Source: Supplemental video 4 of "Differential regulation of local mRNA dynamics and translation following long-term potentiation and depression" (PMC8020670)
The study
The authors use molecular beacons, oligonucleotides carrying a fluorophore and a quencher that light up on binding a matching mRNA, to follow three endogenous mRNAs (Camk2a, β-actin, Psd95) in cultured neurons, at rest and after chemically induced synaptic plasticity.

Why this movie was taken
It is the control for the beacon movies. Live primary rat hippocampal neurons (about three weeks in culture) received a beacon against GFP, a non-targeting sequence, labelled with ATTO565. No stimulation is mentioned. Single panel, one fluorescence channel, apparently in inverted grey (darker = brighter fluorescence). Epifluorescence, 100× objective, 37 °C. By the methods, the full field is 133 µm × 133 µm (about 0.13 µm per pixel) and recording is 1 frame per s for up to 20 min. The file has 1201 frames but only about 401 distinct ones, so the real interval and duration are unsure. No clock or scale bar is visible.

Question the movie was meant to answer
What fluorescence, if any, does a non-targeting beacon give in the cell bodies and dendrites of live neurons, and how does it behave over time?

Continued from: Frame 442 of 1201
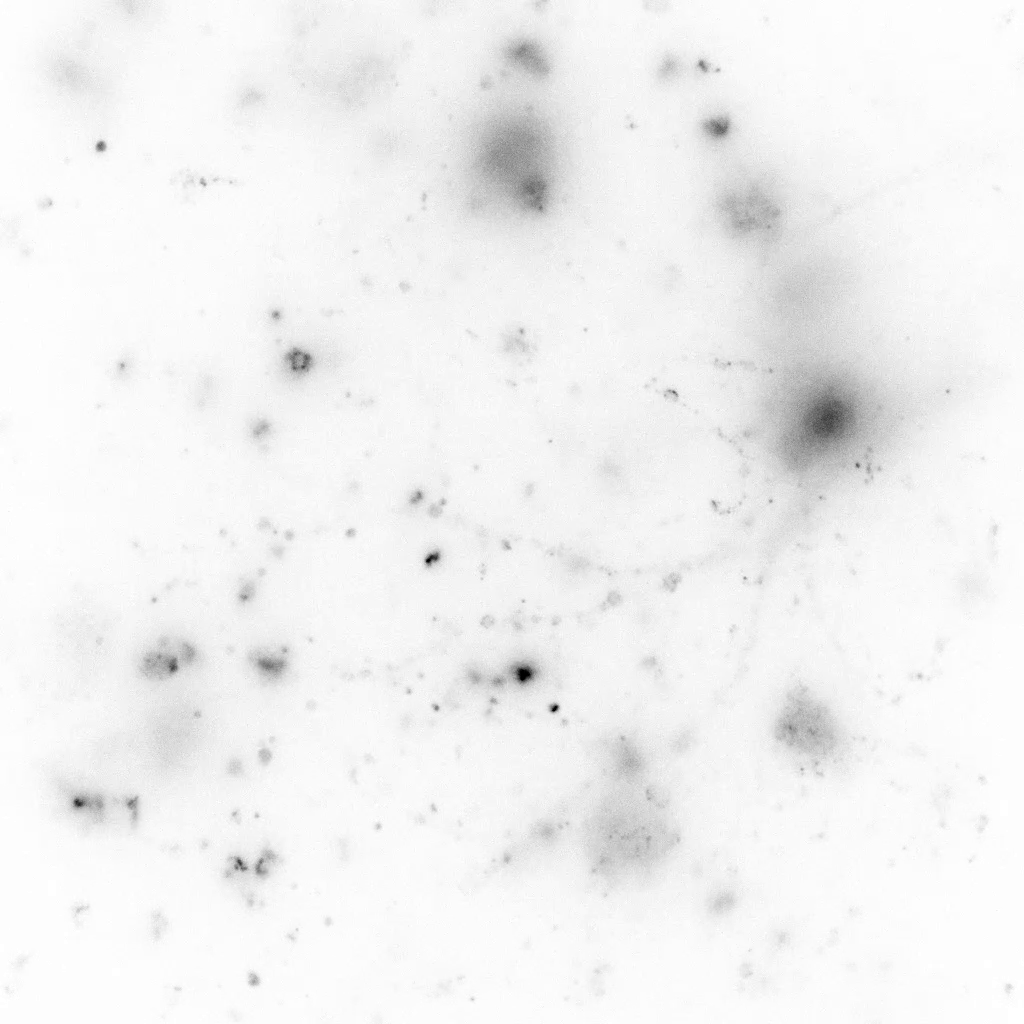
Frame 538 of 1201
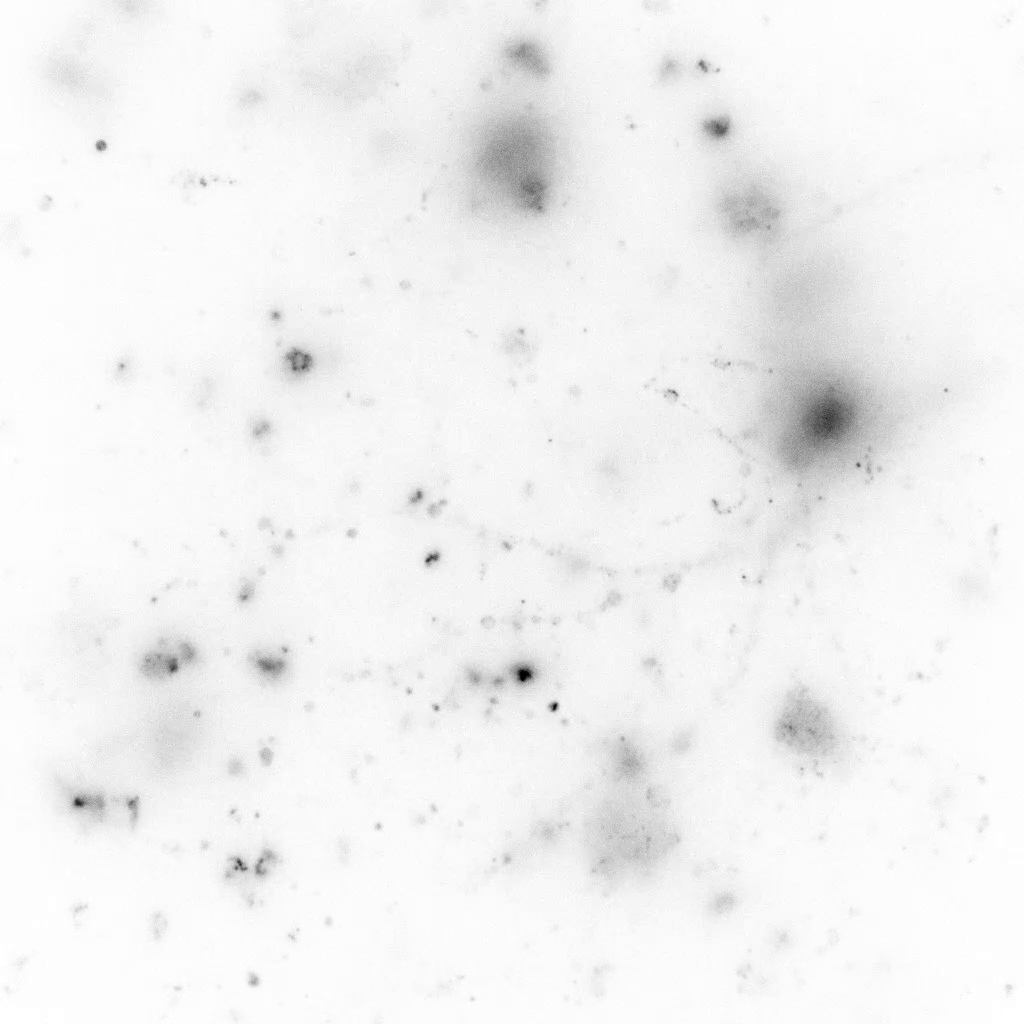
The beads and clusters carrying the non-targeting signal stay anchored over another interval, probably 30 to 100 s, but two faint spots away from them move. Above the curved process, dim spots that are probably one particle appear about 1 µm further out, then some 3 µm back within about 25 frames, and then head outward again. Such reversal, at an average of at least roughly 0.1 to 0.4 µm/s, fits a small vesicle hauled in alternating directions, or one diffusing quickly. Elsewhere, beside a compact cluster on the opposite side of the culture from the bright soma, a blurred spot slides about 1 to 2 µm along a faint process and stops.

Puncta on the curved process and thin neurites still make no run, and a small spot beyond the bright soma shifts by only about a quarter of a micrometre. The curved group of puncta below that soma becomes clearer, which a small focus difference could explain.

The soma glow is almost steady. For the targeted beacons, a stationary punctum is therefore weak evidence of mRNA, and even a lone short run of a dim spot is not proof.

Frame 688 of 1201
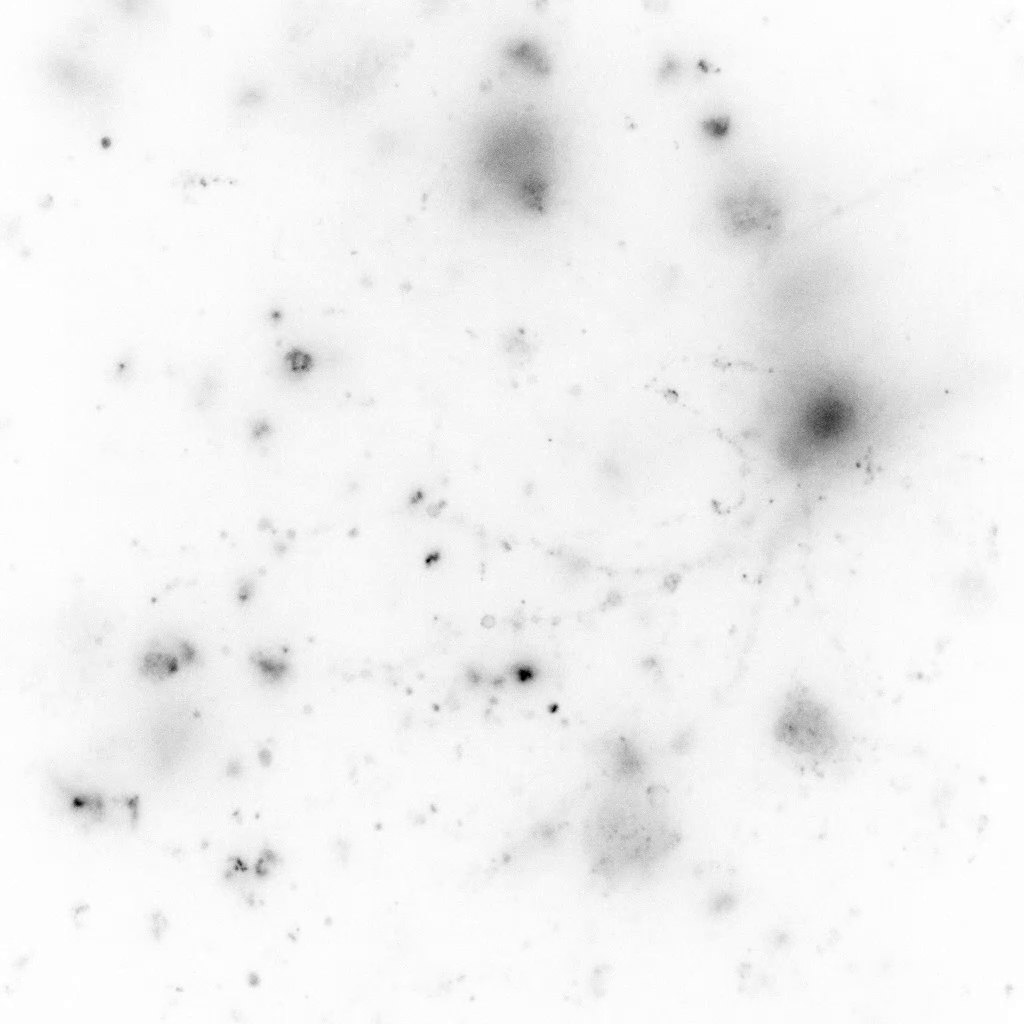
The neurons hold nearly all of the non-targeting beacon's punctate signal in place through another interval, probably 50 to 150 s. Beads along the curved process and the thin neurites keep their order, and the largest clusters neither split nor travel. The faint mobile spot above the curved process, or another like it, moves outward, fades, reappears and then stays parked. A run that ends in a long pause is what a vesicle would show on meeting an anchor, but identity across the gap is assumed.

The isolated spot far from the bright soma jumps abruptly by almost a micrometre, wanders, and ends about 0.7 µm from where it began. It again moves away from its starting place, having returned there before, so it explores a small confined area.

On the partial ring by the granular soma, one bead stays anchored while the fainter arc shifts along the rim, as if the compartment's contents rearrange or it turns.

The bright soma's glow rises by about 3 per cent. That could be slight refocusing, and its faint processes show no clear gain and no advancing front, so it is weak evidence for opening beacon.

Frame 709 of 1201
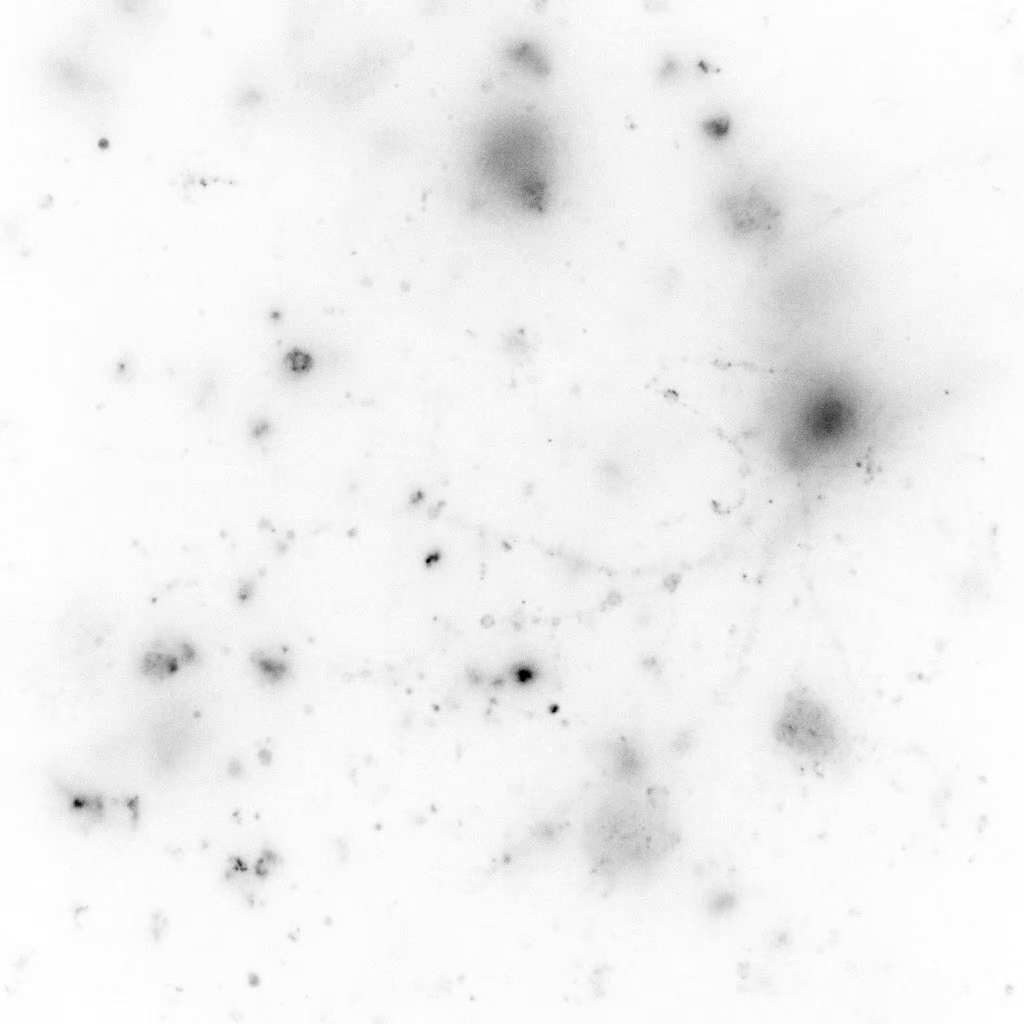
The neurons' non-targeting signal stays anchored over this short interval, probably 7 to 21 s. Beads along the curved process and thin neurites keep their order, and the strong clusters neither split nor travel. A motor-driven granule moving steadily at about 1 µm/s could have covered at least several micrometres. The isolated spot far from the bright soma shifts by only about 0.3 µm, part way back toward its starting place, so it still wanders within a small area, probably as a loosely tethered vesicle or particle.

The partial ring beside the granular soma below the neurites stays in place and remains open, with a slightly more angular outline. That fits a membrane compartment flexing a little or passing through focus, and gives no clear sign of growth or fusion.

The processes below the bright soma keep their faint signal without a moving front, and the soma glow is steady. Neither shows beacon newly entering dendrites or progressively opening.

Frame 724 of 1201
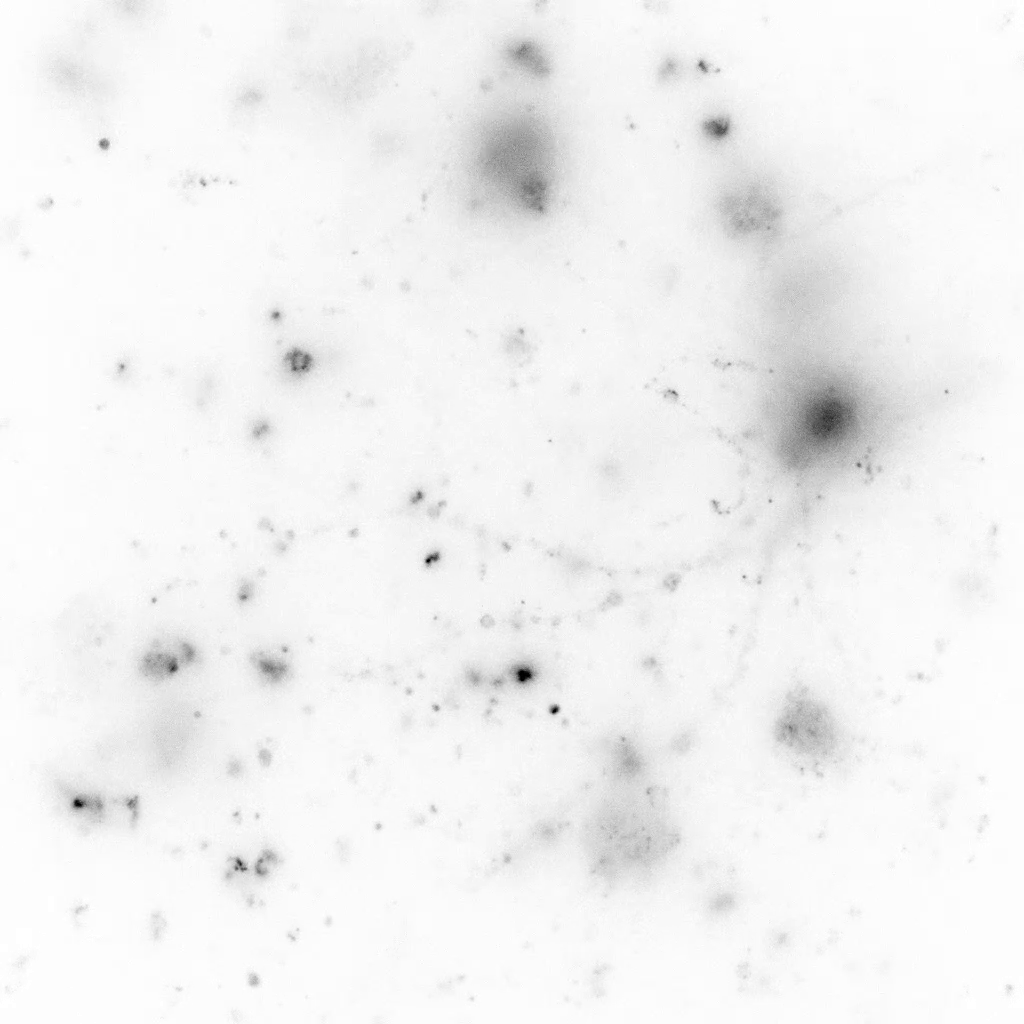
The neurons keep the non-targeting beacon's signal anchored over this short interval, probably 5 to 15 s. Beads along the curved process and the thin neurites hold their order, and the strong clusters stay in place. The isolated spot far from the bright soma does not move measurably, so its wandering has paused.

The process descending from the bright soma, and the fine one beside the granular soma above it, keep about the same faint contrast, with no front advancing from either soma. The partial ring by the granular soma below the neurites also keeps its arc and its anchored bright bead. Nothing here suggests beacon filling dendrites or a compartment remodelling.

The bright soma's glow is level, so there is no sign of further non-specific opening over this interval. Because all these structures hold still together, focus was probably steady too.

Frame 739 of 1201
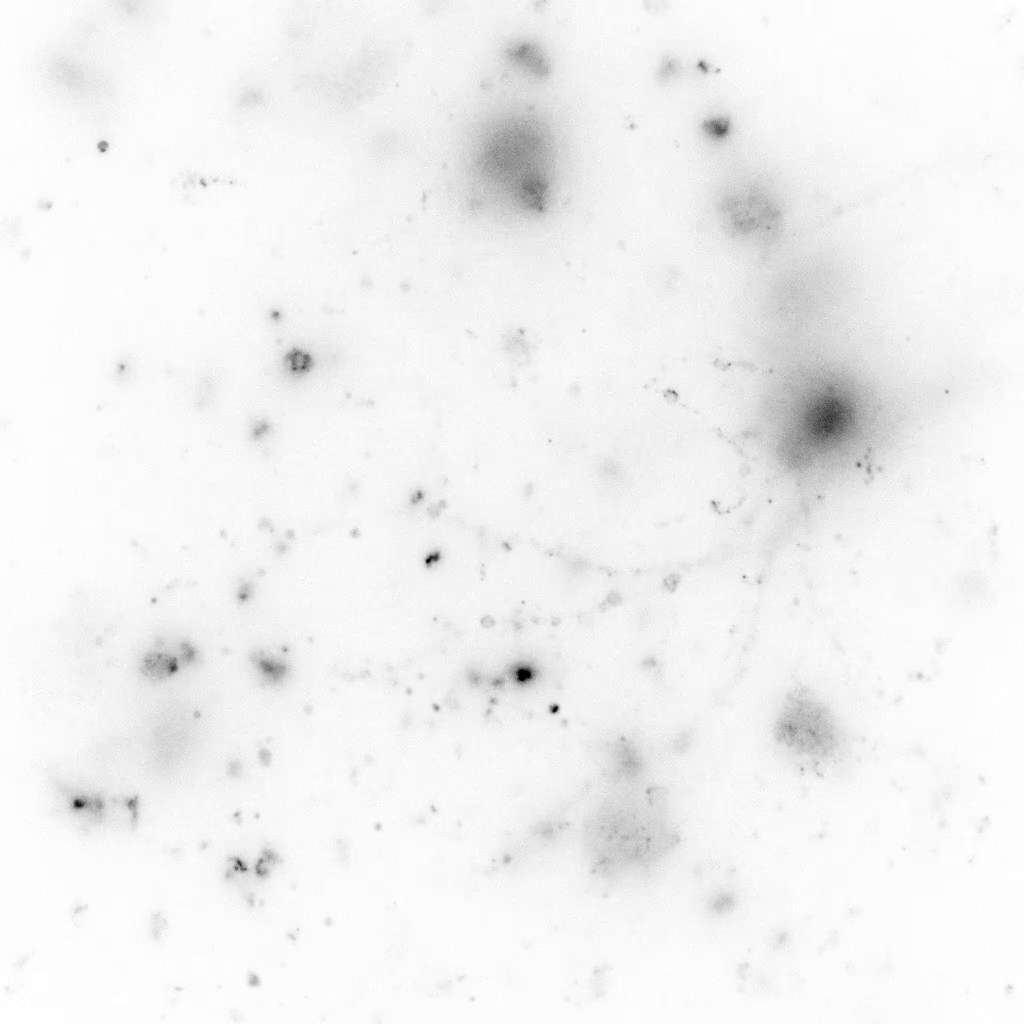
The neurons again hold the non-targeting beacon's signal in place over this short interval, probably 5 to 15 s. Beads along the curved process and thin neurites keep their order, with no directed run, and the bright soma's glow stays level. The faint processes from that soma and beside the granular soma above it keep their contrast, so beacon is neither entering nor leaving dendrites visibly.

The isolated spot far from the bright soma resumes its wandering, moving by about 0.3 µm. It is now clearly a rounded body nearly 2 µm across, with its brightest part at one edge and a paler remainder, where before it looked more uniform. Because the nearby processes do not blur, focus alone is a poor explanation. A lobed vesicle or surface particle turning, or its contents shifting inside, fits better.

At nearly 2 µm across, this body is far larger than a typical mRNA granule known from other work, which supports reading it as an endosome, lysosome or debris particle.

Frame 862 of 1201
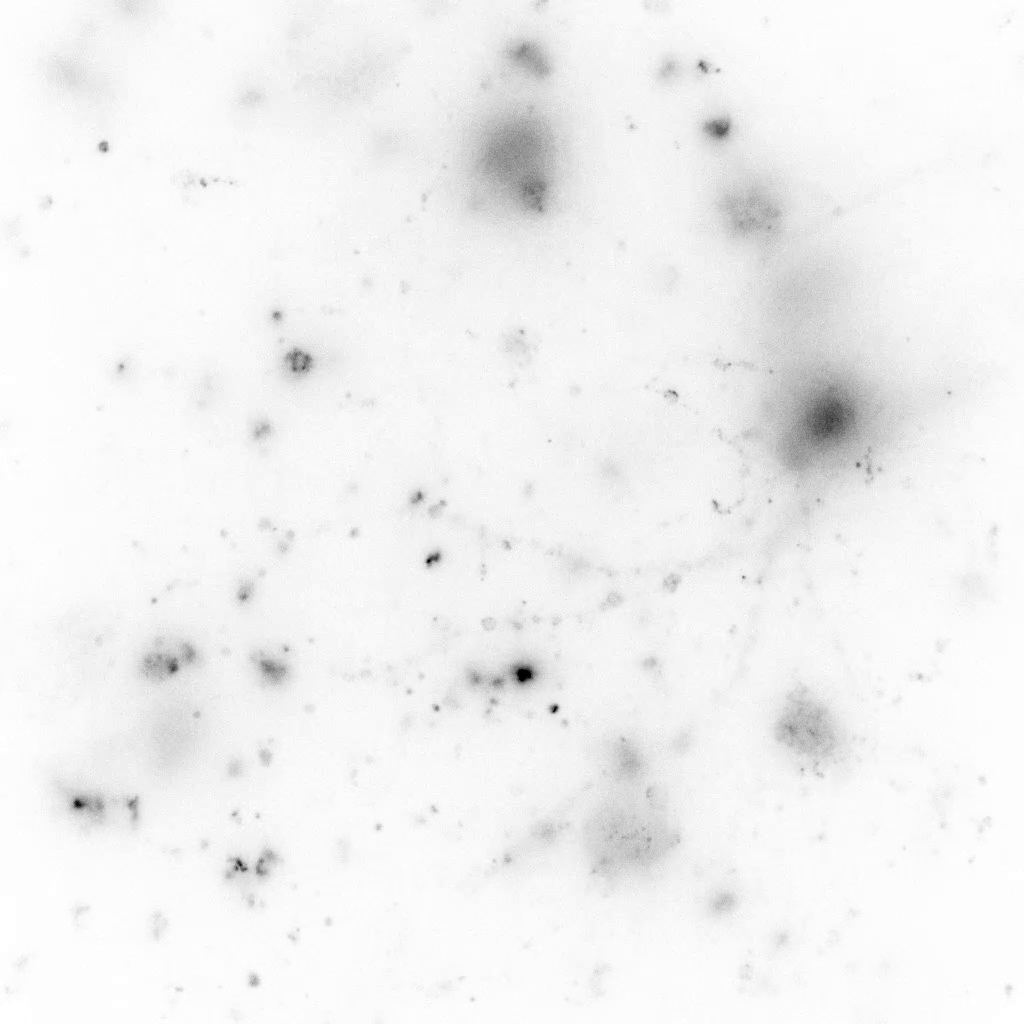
The neurons keep the non-targeting beacon's signal anchored over this longer interval, probably 40 to 120 s. Beads along the curved process and the thin neurites keep their order with no directed run, and the strongest clusters neither split nor travel, so most of this background still behaves as fixed or confined material.

The isolated spot far from the bright soma ends only about 0.1 µm away after wandering in between, and still looks lobed. A small spot beyond the bright soma shifts by roughly 0.3 µm, still tethered movement.

The bright soma's glow falls by about 3 per cent while the other diffuse soma and the brightest cluster gain several per cent. Opposite small changes in fixed structures fit a slight change of focus better than beacon opening or draining. The faint processes keep their contrast and show no front. The end ring of the pale series below the curved process loses about a third of its signal, which may be focus, bleaching or loss of its contents.

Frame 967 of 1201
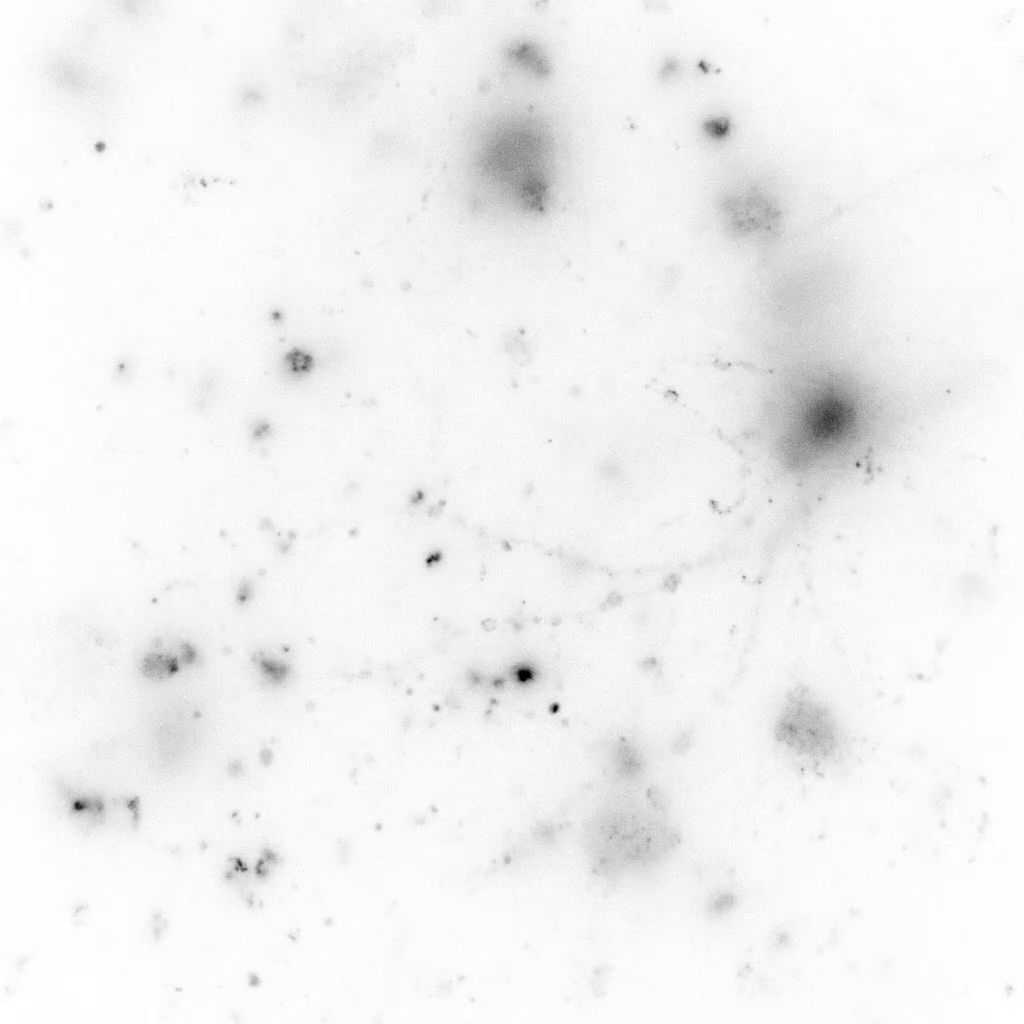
The neurons keep the non-targeting beacon's signal anchored over this interval, probably 35 to 105 s. Beads along the curved process hold their order with no directed run, and the brightest clusters neither split nor travel. The isolated spot far from the bright soma moves about 0.6 µm, returning almost to where it began the movie, which is what a tether or a small enclosure would produce. The small spot beyond that soma shifts by about 0.2 µm.

The short column of puncta beside the curved process fades slightly while the process itself keeps its contrast. This gives no sign of material passing between them.

Several pale, ring-like bodies line up below the curved process, as if strung on one thin neurite. I earlier favoured endosomes, lysosomes or cell fragments for such rings, but swellings of a neurite, with signal at their edges, are also possible. A membrane or axon marker would be needed to decide. The bright soma's glow shows no rise over this interval, so non-specific opening still does not visibly build up.

